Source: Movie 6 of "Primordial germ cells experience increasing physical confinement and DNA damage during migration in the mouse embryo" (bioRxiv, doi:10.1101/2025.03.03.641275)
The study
The authors use live and fixed imaging of mouse embryos and hindgut explants from E7.5 to E9.5 to study how primordial germ cells (PGCs), the precursors of sperm and eggs, move and how surrounding tissues affect them. At about E9.5, PGCs normally travel from the hindgut endoderm through the surrounding mesentery towards the gonadal ridges.

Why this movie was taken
It follows PGCs live in a cultured E9.5 hindgut explant; no drug treatment is mentioned for it. Sox2-eGFP labels PGCs; mKate2-nls labels nuclei. Left panel: merge, with Sox2-eGFP in magenta and mKate2-nls in cyan; middle: mKate2-nls alone; right: Sox2-eGFP alone. A white arrow in the first frame marks one PGC. Tissues are not labelled in the frames. Spinning disk confocal, denoised. The printed clock (hh:mm) runs from 00:00 to 03:07 over 76 frames, about 2.5 min apart. The scale bar length is not stated for the movie; the matching figure stills use 10 µm.

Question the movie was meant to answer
How do the position and shape of the arrowed PGC and its nucleus change over about three hours?

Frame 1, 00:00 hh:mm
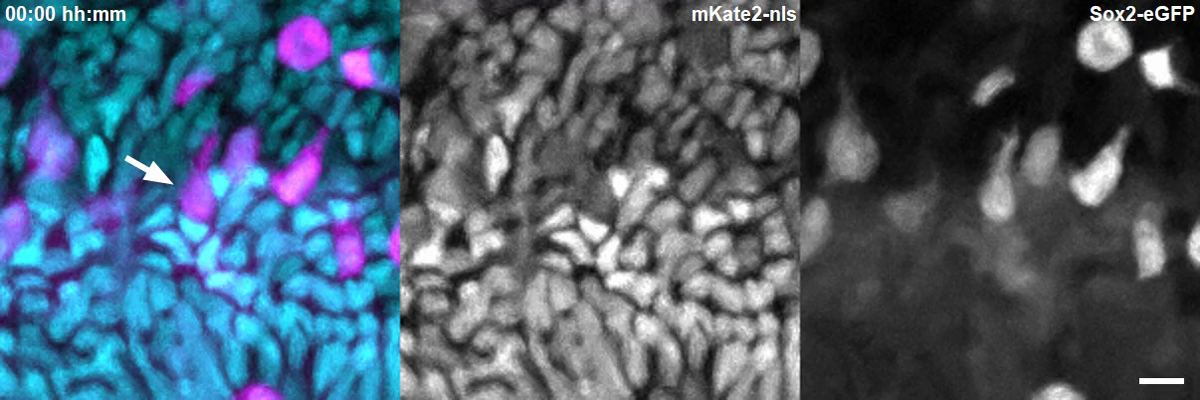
Mouse primordial germ cells (PGCs) sit poised at what is probably a tissue border in this E9.5 hindgut explant. At this stage some PGCs are known to begin directed migration out of the hindgut into the dorsal mesentery, with Kit ligand and CXCR4 signalling among their guidance and survival cues (PMC12629596). A migrating PGC must squeeze through gaps between somatic cells and around extracellular matrix, and its large nucleus is probably the hardest part to fit through. Sox2-eGFP fills the PGC bodies and mKate2-nls marks nuclei generally, so the movie can test whether cell and nucleus deform as the arrowed PGC moves.

The somatic cells differ across the field: crowded, partly columnar nuclei, probably gut epithelium, give way to smaller, dimmer nuclei that may be mesenchyme. The arrowed PGC sits near this transition, its teardrop body wedged among bright somatic nuclei and a tapered process reaching into the dimmer tissue. Its nucleus is a faint oval in the rounded part, dimmer than its neighbours' nuclei, and the process lacks mKate2. Several nearby PGCs point similar processes the same way, suggesting shared polarity, while another deeper in the dimmer tissue is round. A single frame cannot show whether these processes lead or trail, so direction of travel remains open.

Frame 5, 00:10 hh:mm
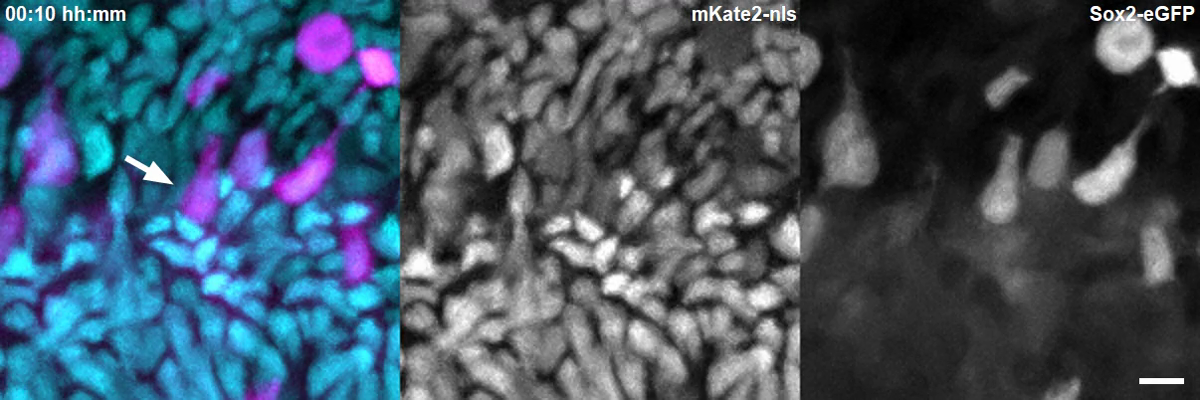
The PGCs are probing the surrounding tissue with their processes before their bodies advance. The arrowed PGC's rounded body stays almost in place beside the bright somatic nuclei, but its thin process broadens into a thick neck and the teardrop becomes more club-shaped. Cytoplasm has probably flowed into the process, perhaps driven by actomyosin contraction, while the nucleus, a faint mKate2 oval about twice as long as wide, stays in the bulbous part.

The neighbour beyond it stretches more clearly: its body narrows and bends as its process lengthens toward a bright PGC in the dimmer tissue. That tissue shifts slightly the same way, so contact or tethering could contribute. A third PGC's process also looks longer. Lengthening with little retreat of the cell bodies favours leading protrusions over trailing tails, without proving it. Somatic nuclei change abruptly between 00:05 and 00:07, suggesting a focal shift, so the exact lengths and the fading of one dim PGC are uncertain.

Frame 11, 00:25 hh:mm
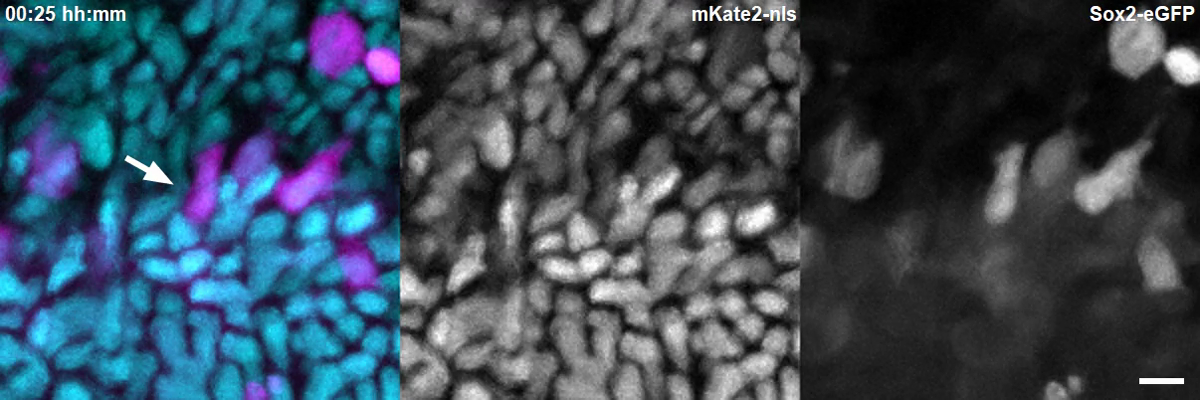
The PGCs are reshaping their processes without yet moving their bodies far. The arrowed PGC keeps its rear against the same bright somatic nuclei, but the end reaching into the dimmer tissue widens while the bulbous part slims, turning the club into a more even rod. This fits continued flow of cell contents into the process. Its faint mKate2 oval also lengthens and narrows, from about twice to nearly three times as long as wide, so the nucleus is probably deforming along the cell's axis, though a bright somatic nucleus overlaps one edge.

The neighbour's thin link toward the bright PGC is lost from view by about 00:15, leaving a shorter, broader process. Its body does not follow, which weakens the idea of a lasting tether. Another PGC farther along the border loses its long process and becomes blunter; a small Sox2-eGFP spot briefly persists near the former tip, either a remnant or the process crossing the plane. Such turnover suggests exploratory protrusions, but somatic nuclear outlines also change and a small PGC fades, so focal drift may account for some apparent retraction.

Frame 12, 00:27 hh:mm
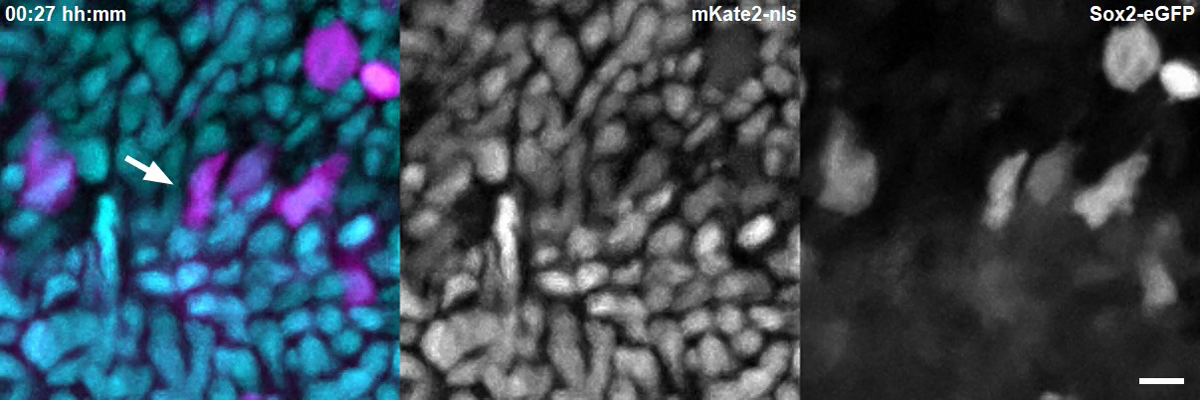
The PGCs barely change over this one step, while the tissue slides past them and the imaging plane shifts. The somatic nuclei move together by nearly a third of a scale bar and change outline across the field, a brightly labelled columnar nucleus appears in the epithelium-like region, and a PGC on the far side of it becomes larger and sharper, all within about 2.5 minutes. That is too widespread and fast to be migration of each cell.

The arrowed PGC does not slide as far as the tissue: its rear gains a little over a tenth of a scale bar on the somatic nuclei beside it, which one step with a focal change cannot prove is movement. It stays elongated, its forward end looks more pointed, and its faint nucleus is a narrow rod aligned with the cell. Farther along the border, the brightest PGC shows a thicker, blunter process and an angular rear with small corners, as if moulded by the nuclei beside it. Its mKate2 signal fills the body but not the process, consistent with cytoplasm extending ahead while the nucleus stays behind. Whether that nucleus will follow remains unseen.

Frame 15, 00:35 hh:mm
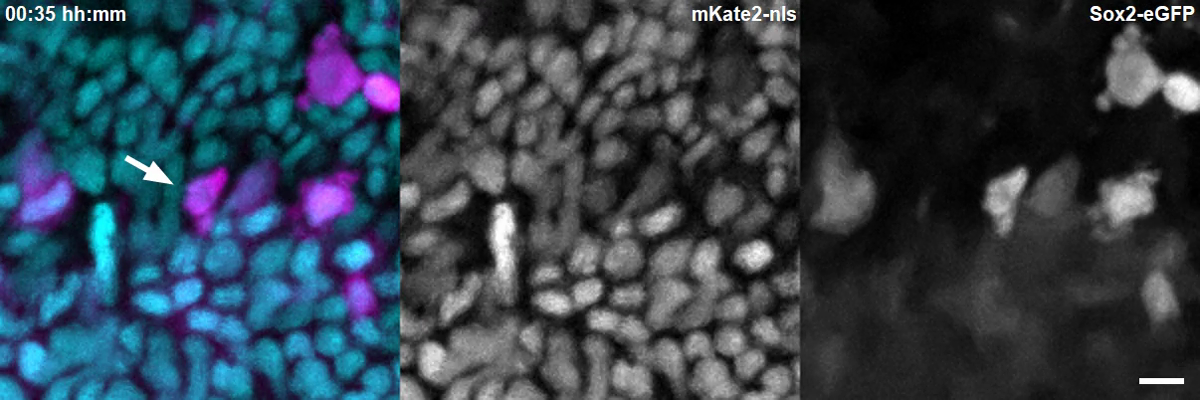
The arrowed PGC is moving its body and nucleus out from among the crowded nuclei, its clearest translocation so far. The tissue slides while the PGC stays nearly fixed in the field, so it gains on its neighbours: its rear and nucleus advance about a quarter of a scale bar past the somatic nuclei between 00:27 and 00:35. The rod develops a waist by 00:30, then its forward half swells while the rear thins to a short tail. The faint nucleus, still narrow and nearly three times as long as wide at 00:32, becomes a plump oval in the swollen half by 00:35. It has probably been squeezed forward and then relaxed, though a slight change of plane could exaggerate the shape change. The tip gains almost no ground, so the cell shortens as its contents move up.

The brightest border PGC's nucleus moves into the base of its process relative to the somatic nuclei and becomes rounder, partly answering whether it would follow. The process then shrinks and small, ragged protrusions surround the body. The large PGC in the dimmer tissue turns angular, then shows rounded buds by 00:35. These resemble pressure-driven blebs, used by migrating zebrafish PGCs, but early cell death could also produce them.

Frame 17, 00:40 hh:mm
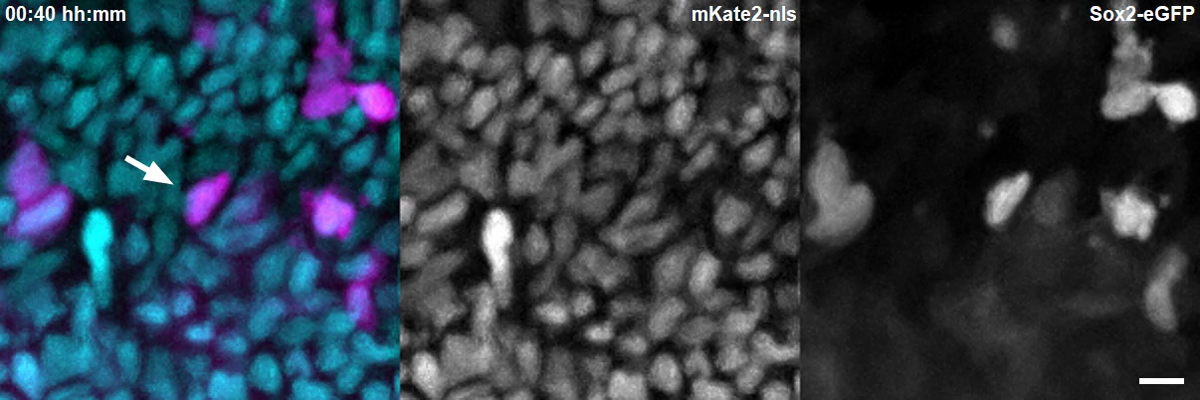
The arrowed PGC completes a step out of the crowded nuclei by drawing in its rear. The thin tail shrinks by 00:37 and is gone by 00:40, leaving a smooth, tapered cell with a gap behind it. Its rear gains nearly half a scale bar on the somatic nuclei in five minutes, and more than three quarters since 00:25, while its tip gains only about a tenth. The cell therefore advances by pulling its back end up to its front, perhaps by actomyosin contraction, and has probably crossed the edge of the epithelium-like tissue. The tail starts to shrink while neighbouring nuclei still hold their outlines, so that part is probably real; its final loss coincides with another tissue-wide focal shift. The nucleus is an oval filling the rear and middle of the cell and stopping short of the tip, aligned with its axis behind a cytoplasmic front.

The brightest border PGC replaces its ragged protrusions within minutes, on several sides, which suggests unpolarised probing or blebbing without net travel. Its nucleus stays in one piece, weakly arguing against death, though small Sox2-eGFP spots around it could be shed fragments. The budding PGC in the dimmer tissue becomes a column above a flattened lobe, but only as focus shifts.

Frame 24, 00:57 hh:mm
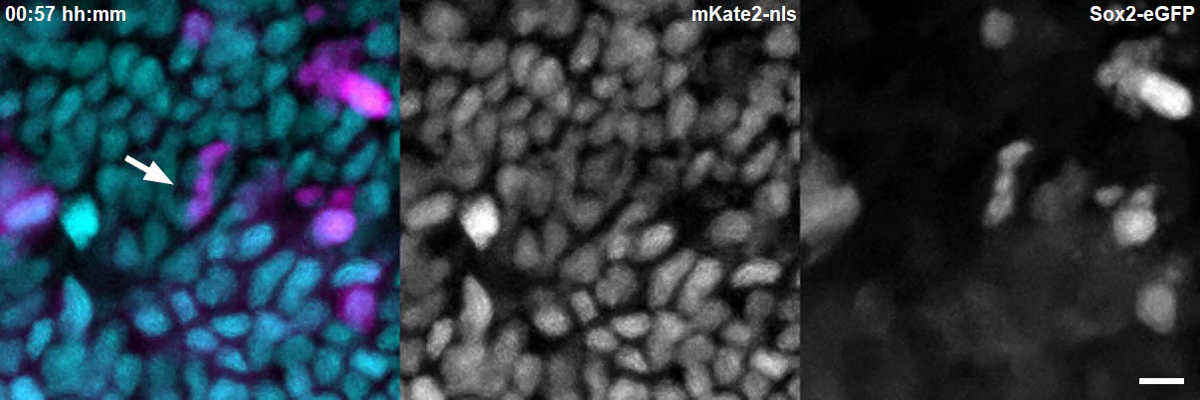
The arrowed PGC now advances its leading end into the dimmer tissue, after staying compact until 00:45. A thin process emerges by 00:50, thickens, and ends in a bent tip well ahead of the body by 00:57, while the rear holds its new place. The body thins into a beaded string with two or three waists, so cell contents are probably being pumped forward through tight gaps between somatic cells. The body is now narrower than the nuclear oval seen at 00:40, so the nucleus is either being squeezed or slipping out of plane; somatic nuclei lie across the cell and its own can no longer be separated. Somatic nuclei also change outline, but the stepwise growth argues against focus alone.

The large PGC in the dimmer tissue is breaking up: its body divides into irregular lobes by 00:52 and crowds against its bright, intact neighbour by 00:57. The brightest border PGC stops probing on all sides: its body smooths around an intact nucleus while rounded Sox2-eGFP lobes persist on the side facing the dimmer tissue, one already separate by 00:47, probably shed. The dim neighbour extends a fine thread, then loses it within minutes.

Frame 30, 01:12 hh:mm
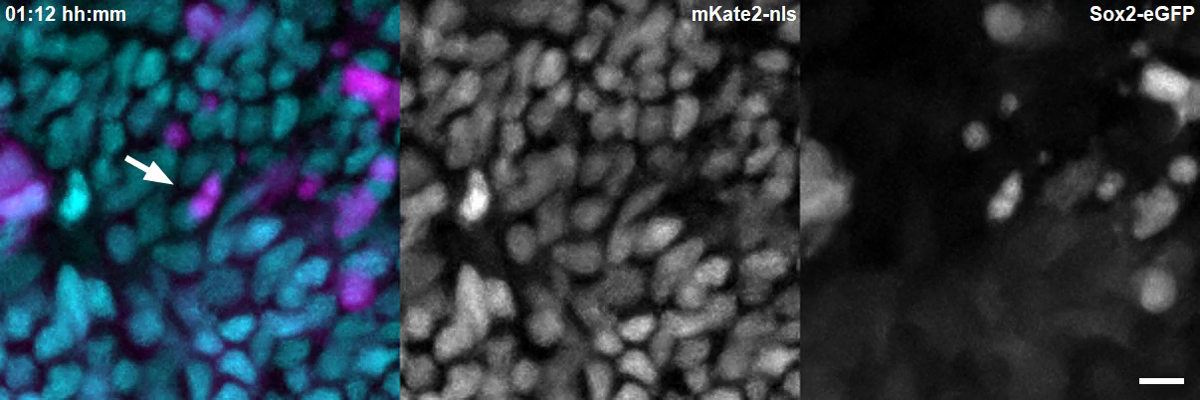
The arrowed PGC fails to turn its forward reach into further whole-cell movement. Its tip forks by 01:02, one branch rounds up apart by 01:05, and the other separates by 01:07. The body, still held at its rear, shortens through a thin taper into a waisted oval. The stepwise order favours cytoplasmic lobes pinching off over a focal shift alone, although fine links could persist out of plane. Neither rounded piece shows obvious mKate2, so the nucleus has probably stayed behind; its shape is now unresolved. *C. elegans* PGCs normally shed lobes that endoderm cells digest (PMC9536838), but mechanical rupture of a cell squeezed between its neighbours, or early cell death, could also explain this.

The brightest border PGC re-extends toward the dimmer tissue: its process thickens by 01:02, then swells into a round lobe beyond a narrow neck. By 01:10 a somatic nucleus fills the gap between lobe and body. Faint mKate2 overlap in that lobe may be nuclear material or a somatic neighbour. The large PGC in the dimmer tissue loses its remaining lobes by 01:05, leaving only small Sox2-eGFP spots beside the intact bright PGC. It has probably fragmented too, though some of it may have left the plane.

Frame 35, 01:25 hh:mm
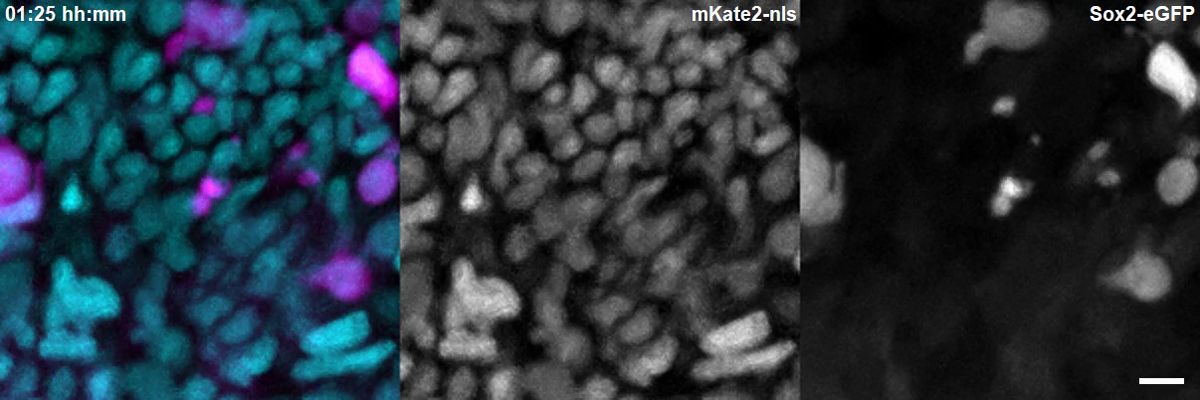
The arrowed PGC is now breaking into lobes in place instead of recovering its migration. Its waisted body splits into two or three rounded lobes by 01:15, draws back into a rod by 01:20 to 01:22, then is knobbed again at 01:25, with no net advance. Sox2-eGFP stays concentrated in a body less than half the area of the compact cell at 00:40. Intact PGCs show mKate2 overlap across their bodies, whereas this one shows no clear nucleus. Cell fragmentation, by apoptosis or by mechanical rupture, or an anucleate remnant, is therefore more likely than simple blebbing, which remains possible if the nucleus is weakly labelled or out of plane. One of the rounded fragments nearby disappears by 01:15, through engulfment, dispersal or leaving the plane.

Other PGCs remain whole and keep reshaping. A round PGC that has sat beside the crowded nuclei since the start shows a faint sideways taper that becomes distinct by 01:25, and another, beyond the crowded nuclei, extends a blunt lobe from 01:22. Both look like new protrusions, although somatic outlines also shift at 01:25.

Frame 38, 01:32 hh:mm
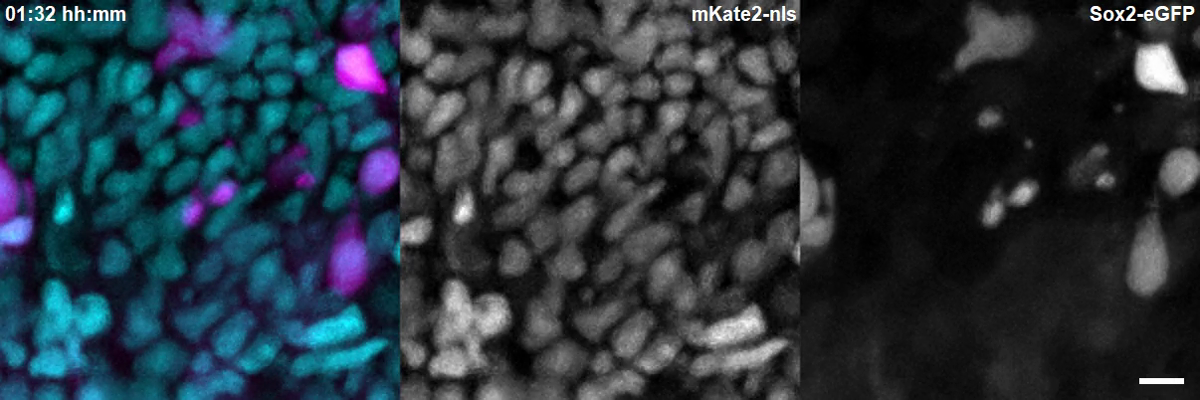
The arrowed PGC is still breaking up: its knobbed remnant stretches into a dumbbell at 01:27, thins at the middle by 01:30, and forms two rounded lobes joined only by a thin bridge at 01:32. Progressive thinning favours pinching apart over a sudden focal jump. Neither lobe shows a distinct nucleus, so fragmentation of a dying or ruptured cell, or pinching of an anucleate remnant, fits better than division or migration.

The formerly round PGC beside the crowded nuclei instead changes polarity. It loses its sideways taper while a new process grows at nearly a right angle, reaching toward a neighbouring PGC by 01:32. Its body and mKate2 overlap lengthen along this axis, suggesting that the nucleus deforms with the cell. The opposite end barely moves, so this is elongation, not yet travel; whether the PGCs touch is unresolved. Uneven tissue drift makes small displacements of other PGCs unreliable.

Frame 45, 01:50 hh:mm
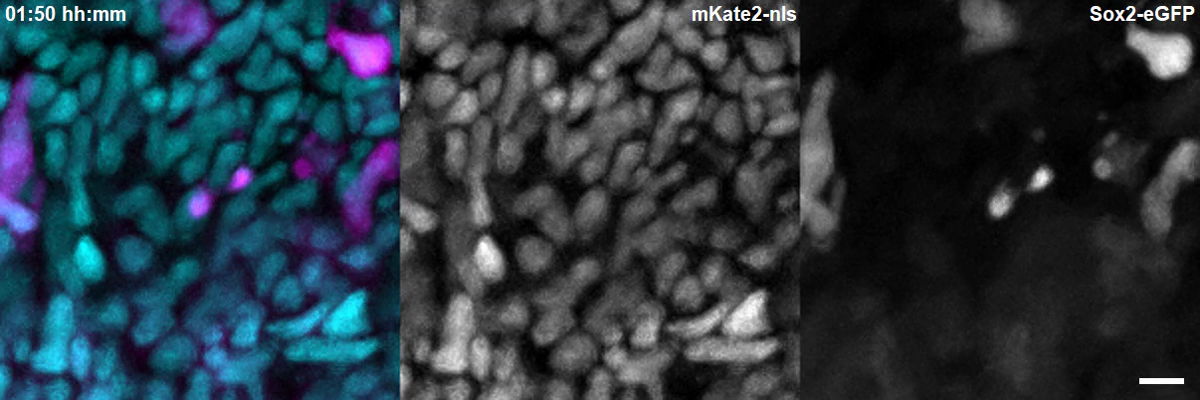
The PGC that repolarised beside the crowded nuclei now converts its reach into movement. Its thin process thickens through 01:40, then the tapered body empties into it, leaving a bent column by 01:50. Its rear gives up a little more than a scale-bar length, well beyond the small drift of nearby somatic nuclei. Its mKate2 overlap narrows and shifts into the former neck, so the nucleus probably deforms and follows the cytoplasm, perhaps pushed by rear contraction. It now merges visually with the neighbouring PGC, so contact is plausible, but their boundary is unclear and its leading end reaches the edge of the field.

The arrowed PGC's remnant persists as two lobes that move slightly apart, with a faint, fading taper still between them.  A nearby fragment fades by 01:40, through clearance or defocus.

The brightest remaining PGC, deep in the dimmer tissue, rounds at 01:37, then sends out a blunt process by 01:45. A PGC at the far side of the crowded nuclei appears to lengthen sharply by then, though it may be entering the plane.

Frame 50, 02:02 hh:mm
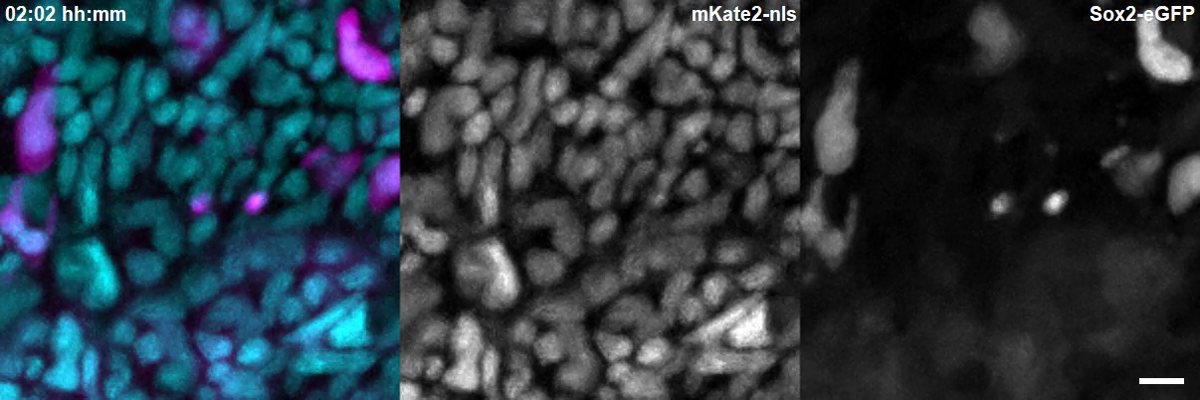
The arrowed PGC's remnant is coming apart, not migrating. Its two lobes drift about a quarter of a scale-bar length farther apart and the joining taper is lost. One lobe shrinks and dims by 02:02 while the other stays compact and bright. Neither shows a distinct nucleus, so continued fragmentation, perhaps with dispersal or engulfment of one piece, remains likelier than recovery.

Intact PGCs keep remodelling. The brightest one withdraws its blunt process by 01:57 and curves into a bean, as if bending around adjacent somatic cells. Beyond the crowded nuclei, the lengthened PGC shortens into a teardrop with a blunt, Sox2-eGFP-rich cap lacking mKate2, consistent with cytoplasm gathered at one side of its nucleus. A gap opens to the PGC beside it, whose thin arms embrace a somatic nucleus.

The repolarised PGC stays a bent column until 01:57, then appears compact at 02:00. The tissue slides toward the edge of the field at that moment and carries part of the cell out of view, so neither rear retraction nor further travel can be judged.

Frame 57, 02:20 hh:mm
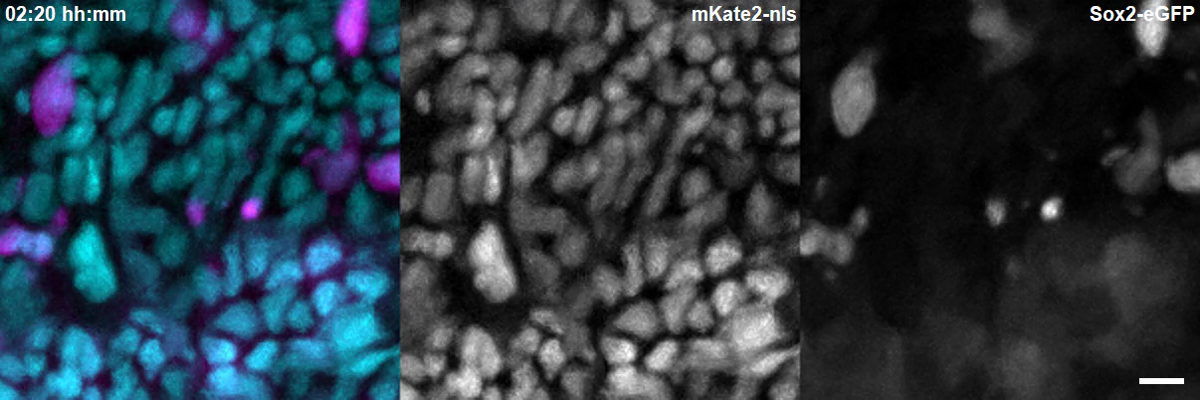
The arrowed PGC has stopped migrating, and its two lobes persist as small, separate-looking bodies. The fainter lobe almost vanishes by 02:07, then returns by 02:15 at about the same distance from its brighter partner. Its dimming at 02:02 therefore probably reflected movement out of focus, and my suggestion of dispersal or engulfment now looks weak. Neither lobe shows a distinct nucleus, so they still look like fragments.

Intact PGCs are withdrawing their extensions. Beyond the crowded nuclei, the teardrop PGC loses its taper and becomes a smooth oval, while its blunt cap retreats by most of a scale bar, more than nearby somatic nuclei drift. The cap thus behaves like a rear drawn in, probably by actomyosin contraction. The PGC beside it shortens one arm to a knob, loosening its embrace of the somatic nucleus.

The brightest PGC straightens and its hooked end withdraws as it leaves the field, while a dimmer PGC nearer the remnant shows a new curved process by 02:17. Widespread somatic nuclear changes from 02:15 make that last change less certain.

